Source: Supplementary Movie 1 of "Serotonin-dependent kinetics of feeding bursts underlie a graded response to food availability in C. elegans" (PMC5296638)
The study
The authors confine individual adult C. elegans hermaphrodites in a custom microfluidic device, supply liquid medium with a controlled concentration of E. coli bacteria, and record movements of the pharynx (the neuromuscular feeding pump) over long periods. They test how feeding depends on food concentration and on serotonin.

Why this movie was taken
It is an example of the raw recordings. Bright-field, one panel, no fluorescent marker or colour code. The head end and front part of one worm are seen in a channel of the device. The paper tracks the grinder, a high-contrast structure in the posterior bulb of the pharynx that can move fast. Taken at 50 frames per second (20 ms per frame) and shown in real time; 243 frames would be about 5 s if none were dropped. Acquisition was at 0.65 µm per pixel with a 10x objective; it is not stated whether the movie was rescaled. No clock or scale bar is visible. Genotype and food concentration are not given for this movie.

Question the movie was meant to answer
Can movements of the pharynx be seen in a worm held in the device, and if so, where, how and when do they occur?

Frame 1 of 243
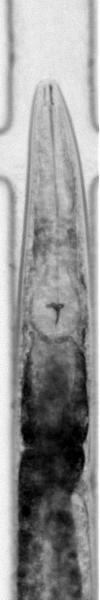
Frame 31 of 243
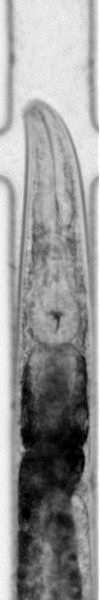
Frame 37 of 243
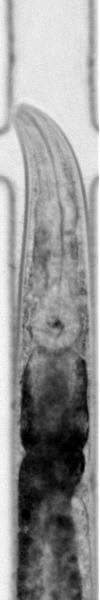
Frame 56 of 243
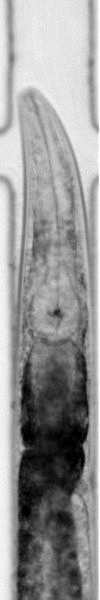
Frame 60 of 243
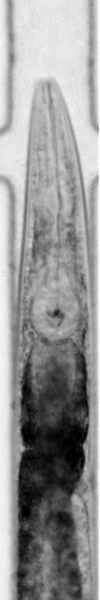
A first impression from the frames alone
The first visible opening in each pump is in the posterior corpus, not at the mouth end. The posterior corpus line darkens while the grinder is still a T (for example frames 67, 139, 196, 222), then the anterior corpus widens and the grinder gathers. The notes estimate a lead of about a sixth of a cycle. Established: MC neurons synapse near the corpus-isthmus junction, and the bulb is recruited by electrical coupling. Inference: excitation starts near that junction and spreads both ways. A small opening may simply be easiest to detect there.

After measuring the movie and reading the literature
Front of worm's throat pump leads its grinder
In one worm, the front chamber of the throat pump opened before the rear grinder moved in all 53 feeding strokes measured, but any head start of the chamber's rear end over its mouth end was tiny, so that end looks first mainly because its line darkens most.

What could not be tested comes first: there is one worm, one usable movie, and no worm lacking MC input or EAT-5. The cause of any order in the pump is therefore untested. The only other movie shows the bulb alone.

The pharynx of C. elegans pumps by opening its three-sided lumen in the corpus while the grinder turns in the terminal bulb. The first reader saw the posterior corpus line darken while the grinder still lay in its resting T, and proposed that excitation starts near the corpus-isthmus junction and spreads both ways.

The comparison with the grinder is real in this worm. After straightening the head and following the lumen, the posterior corpus leads the grinder in 53 of 53 fitted cycles. The pooled lag is 0.14 cycle in the sharper part and 0.08 in the first 84 frames, although threshold crossings in that first part do not exclude zero.

The comparison with the anterior corpus is mostly a matter of visibility. The posterior line gains about 25 grey levels on opening, the line at 145-165 about 3. Measured by sideways movement of the lumen line in frames 85-243, the 25% onset is -0.453 cycle posteriorly and -0.445 and -0.451 at two anterior stations. An imposed delay of 0.06 cycle or more was recovered, while 0.03 was not resolved.

Several measurements lean the other way. The posterior corpus is earlier in 36 of 53 cycles against one anterior station and 35 of 53 against the other, with medians of 0.004 and 0.009 cycle. It is further open in early phase in both stretches, and posterior-only frames outnumber anterior-only frames 7 to 0 at station 145-165, though only 3 to 1 at the mouth-end station. A lead of a millisecond or a few remains possible.

The junction, where the proposed excitation should begin, moves later than the posterior corpus in 41 of 53 cycles. This does not favour spread both ways, though its contrast rises early and mechanics could mask electrical order.

Frame timing needs care: 4.48 frames at 20 ms would be 11 pumps per second, whereas the paper's interval is 174 ms. I infer that every second frame is shown, making the grinder lag about 15-25 ms.

The source paper tracks the grinder and plots no lumen data in any of its six figures. The general order is known: corpus and bulb nearly simultaneous, then anterior isthmus (PMC4791602), with the bulb excited from the corpus (PMC4267947). What is left is a rough lag in one worm. The finding is ordinary and its interpretation unsupported.

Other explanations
1. A real but very small posterior-first lead (about 0.004-0.03 cycle), from mechanics or excitation. For: 36/53 and 35/53 cycles, early fraction in both stretches, posterior-only frames 7 to 0 against 145-165. Against: below the resolved lag; mouth-end station shows 3/1 and 2/2 frames at thresholds 0.4 and 0.5; pooled CI spans zero in the sharper stretch. About 20%.
2. The first reader's version: excitation starts near the corpus-isthmus junction and spreads both ways. For: MC synapses there; junction line contrast rises early. Against: the junction's displacement is later than the posterior corpus in 41 of 53 cycles, and no sizeable anterior delay. Isthmus mechanics could hide an electrical lead, so it is not excluded. About 7%.
3. Head bending, tissue shift or focus artefact. For: first 84 frames straighten imperfectly, tissue shift up to 0.69 px there. Against: grinder lag 18/18 there and 35/35 elsewhere. About 3%.

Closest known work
Nearest: PMC4791602 (opened): a pump begins with nearly simultaneous contraction of corpus and terminal bulb, followed by anterior isthmus. Same: corpus opens nearly as a unit, junction/anterior isthmus later. Differs: here a grinder lag of 0.08-0.14 cycle is resolved.
PMC4267947 (opened): bulb normally excited by spread from the corpus, lost in eat-5; otherwise tightly synchronised. Same direction of order; no lag value in passages read.
PMC6499512 (opened): MC synapses at metacorpus/anterior isthmus; corpus and anterior isthmus contract simultaneously; bulb coupled electrically.
PMC8331187 (opened): lumen and anterior valve open nearly synchronously in feeding; calcium rises synchronously in anterior tip and procorpus in serotonin-induced pumping.
PMC2795780 (opened): EPG has separate corpus and bulb relaxation spikes; no onset delay in passages read.
PMC9462848 (opened): corpus and bulb changes in a pump, no order in passages read.
Not available: two ids tried from memory for older food-transport and high-speed lumen studies; such studies may contain the order.
Left as new: only a rough number for the corpus-to-grinder lag in one worm.

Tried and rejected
Right-edge tracking (jumped to channel wall). Connected-component grinder measure failed, replaced by dark-mass centroid. Line contrast as a common clock: rises posteriorly but falls at stations 116-140 in frames 85-243 when the lumen opens. 50% crossing as main onset: the curve has a shoulder near half amplitude. 20 ms per frame: gives 11 Hz. The earlier wording that the grinder lag was uncertain in frames 1-84 was narrowed: threshold crossings are uncertain there, the Fourier lag is not.

